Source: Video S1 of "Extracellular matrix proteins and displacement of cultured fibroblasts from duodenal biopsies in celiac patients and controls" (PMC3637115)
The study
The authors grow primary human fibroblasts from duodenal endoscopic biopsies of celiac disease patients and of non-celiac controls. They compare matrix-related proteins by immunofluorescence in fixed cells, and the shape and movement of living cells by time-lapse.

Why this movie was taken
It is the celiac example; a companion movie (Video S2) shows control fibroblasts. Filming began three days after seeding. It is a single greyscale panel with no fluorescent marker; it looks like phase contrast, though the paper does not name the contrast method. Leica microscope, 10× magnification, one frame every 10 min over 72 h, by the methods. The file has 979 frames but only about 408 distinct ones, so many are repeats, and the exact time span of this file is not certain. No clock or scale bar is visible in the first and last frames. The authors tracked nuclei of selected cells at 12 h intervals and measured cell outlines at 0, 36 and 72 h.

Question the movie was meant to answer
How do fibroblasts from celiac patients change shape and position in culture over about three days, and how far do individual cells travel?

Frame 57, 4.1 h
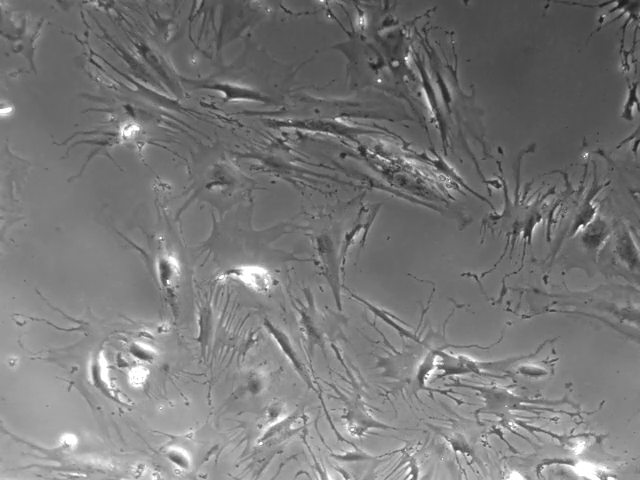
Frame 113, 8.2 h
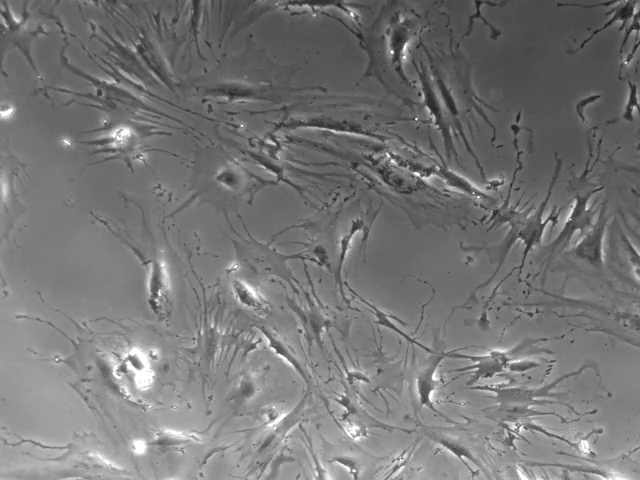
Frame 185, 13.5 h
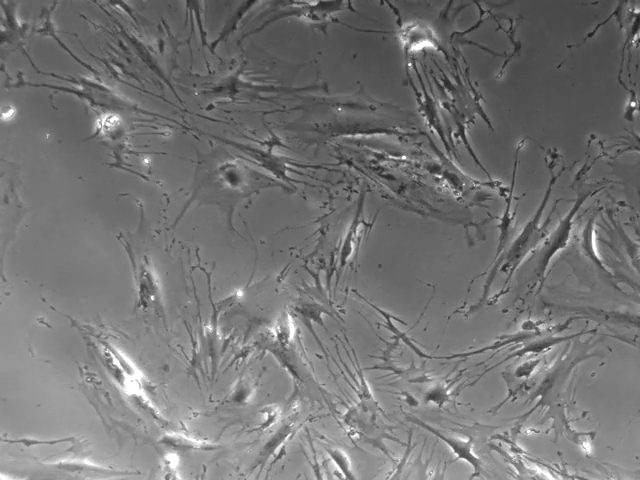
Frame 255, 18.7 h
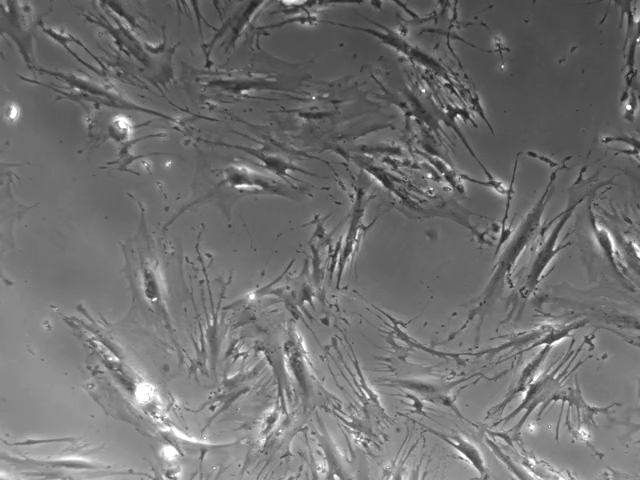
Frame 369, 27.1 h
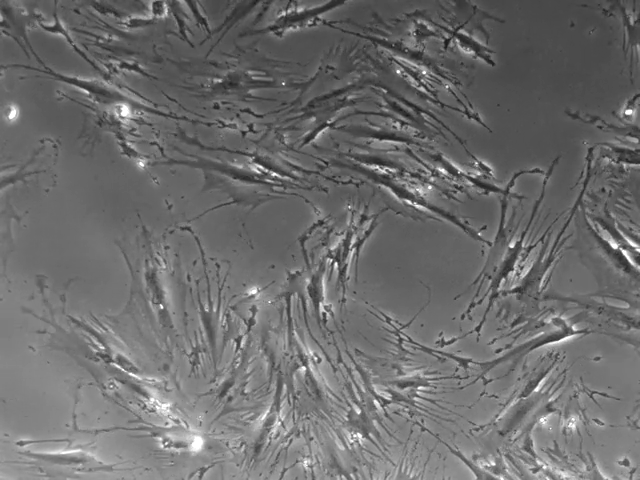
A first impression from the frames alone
A retracting cell seems to leave a refractile remnant that lasts about 60 h and becomes a meeting point for neighbours. Seen: from about 4 to 8 h a bright patch sits at one tip of the arched cell. By about 10 h the cell has moved away and the patch stands alone. It condenses to a bright dot by 12-13 h and can be followed, with small displacements, to 72 h. From about 30 h the comb-edged cell extends a concave-edged lamella that ends at this dot, and other processes converge there. The notes treat the dot only as a landmark. Inference: a cell fragment or adhesion residue was left on the substrate and later became an anchor or was held between neighbours. It creeps with the cells, so it is not simply fixed to the plastic. It could also be an inert particle trapped at a junction.

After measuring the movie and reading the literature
Fibroblast leaves a fragment that neighbours carry
In one event, a piece of cell left behind as a fibroblast pulled away rounded into a bright bead that stayed among its neighbours for about 60 hours, but the neighbouring cell edge kept its shape when bead and edge parted, so the bead is not shown to be an anchor.

Two tests this finding needs cannot be run on the file: labels to show that the object is a membrane-bounded piece of cell, and removal of the bead to see whether the attached edge recoils. The one natural substitute for the second came out against an anchor.

What is seen, in one event, is a bright patch forming at 1.3-1.9 h where the thin tail of an arched cell overlaps a comb-edged neighbour. The arched cell rounds to an oval and pulls away. By 6.6-7.7 h an irregular piece with a dark core and bright rim lies alone. No particle is seen to drift in. The retracting cell stays intact for about nine hours more, so it was not dying at once. The piece changes outline; by 10.9 h a neighbour's process ends at it, and at 12.2 h it turns quickly into a bead. The bead is followed in every decoded frame to 72 h, moving 61 px net while the field drifts under 2 px. That it is a shed cell fragment is an inference. Which cell gave it is uncertain, because several overlap there.

From about 13 to 37 h the bead lies on a neighbour's edge, at 28-37 h near the apex of an arched lamella. Between frames 509 and 541 they part. The arch keeps its shape and its left limb moves about 2 px. The limb had shifted by up to 6 px and back while in contact, and another attachment may have taken over, so this argues against a lasting anchor without excluding an earlier link. Passive carrying is plausible, but the flow measurement supports it only weakly and fails on total displacement.

How general is it? Of nine other long-lived bright tracks inspected in this movie, one has a clear similar origin, a retracted strand that beads and rounds. A third candidate failed, since its granule was already at the cell tip. Of nine inspected in the control movie, none is clear. This small, hand-picked inspection gives no rate and says nothing about celiac disease.

The source paper does not report it in its text, in Figure 4 or in Figures 1 and 2. The nearest known process is blebbisome release, where a single retraction leaves a large attached piece, including from human colon fibroblasts. What remains is one long, unlabelled record of a known kind of event, with its proposed anchor role unsupported.

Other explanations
1. Broken tip or blob of the comb-edged cell or flat lamella, not the arched cell (about 20%, still a shed fragment; a subtype of the best explanation). For: the patch begins at that cell's upper edge and its process ends at the fragment at 149-165. Against: it separates as the oval cell pulls away.
2. Inert debris already on or under the tail and exposed by retraction (about 15%). For: debris settles elsewhere (S2 frame 497), and in 1 other case a bright granule was already at a cell tip before it stood out as a dot (frames 359-437). Against: spread outline that changes during 91-165, then rounds.
3. Floating particle replacing the fragment at frame 167 (about 5%). For: abrupt change, speck nearby at 175. Against: same position at 165-167 and no fragment remains beside it.
4. Load-bearing anchor (about 6%, a claim about role and not origin). For: dot on the edge from 13 to 37 h and at the arch apex; the limb shifts a few px while in contact. Against: the dot travels 61 px net and the edge keeps its shape on parting; edges often pass the dot nearly straight.
5. Blebbisome specifically (about 15%, subtype of the best explanation). For: single retraction, attached remnant, size. Against: continuous blebbing not resolved; becomes a compact, still bead.
6. Footprint of a dying cell (about 3%). Against: the retracting cell stays intact for about 9 h after separation.

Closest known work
Nearest: PMC11906356 (opened, passages), blebbisomes. Same: a single retraction leaves a large piece attached to the substrate which is then severed, average 10 um and up to 20 um, also in normal human colon fibroblasts. Differs: actively blebbing and motile, shown with markers; here no blebbing is resolved and the piece becomes a still bead.
PMC12540046 (opened, passages), commentary on it: persistence up to 72 h in vitro.
PMC12528690 (opened, passages), footprint of death: retraction-left membrane rounds up and is engulfed, but from dying cells, about 2 um and about 40 per cell.
PMC11473597 (opened, passages), migrasomes: 0.5-3 um, on retraction fibres, engulfed or stuck to other cells.
PMC9926842 (opened, passages): phase-contrast movies of migrasomes from human mesenchymal stromal cells, including retraction-based formation and sudden phase shifts.
What is left as new: only the roughly 60 h unlabelled record of one such piece rounding and staying at a neighbour's moving edge. No passage read describes a remnant anchoring a neighbour's lamella.

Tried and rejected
Arrival from the medium: not seen in the distinct frames before separation. Stage drift: cumulative under 2 px. Ring optical flow as proof of carrying: best locally but recovers the total path badly, x with the wrong sign, so weak support only. Automatic search for similar remnants: 35 long tracks in the main movie and 52 in S2, but many are granules, halos or settled debris, so no rate and no celiac-control comparison. Third candidate (frames 359-437): the bright granule is already at the cell tip before rounding, so not counted. Second remnant as another meeting point: it lies in open space at 203-237 and at a lamella edge about 305-373, then a bright cell passes near it at 407-441, so its later identity is uncertain. Edge position after about frame 550 is noisy and was not used. Whether dot and edges coincide more often than chance was not tested, because the dot's halo distorts the edge signal around it.

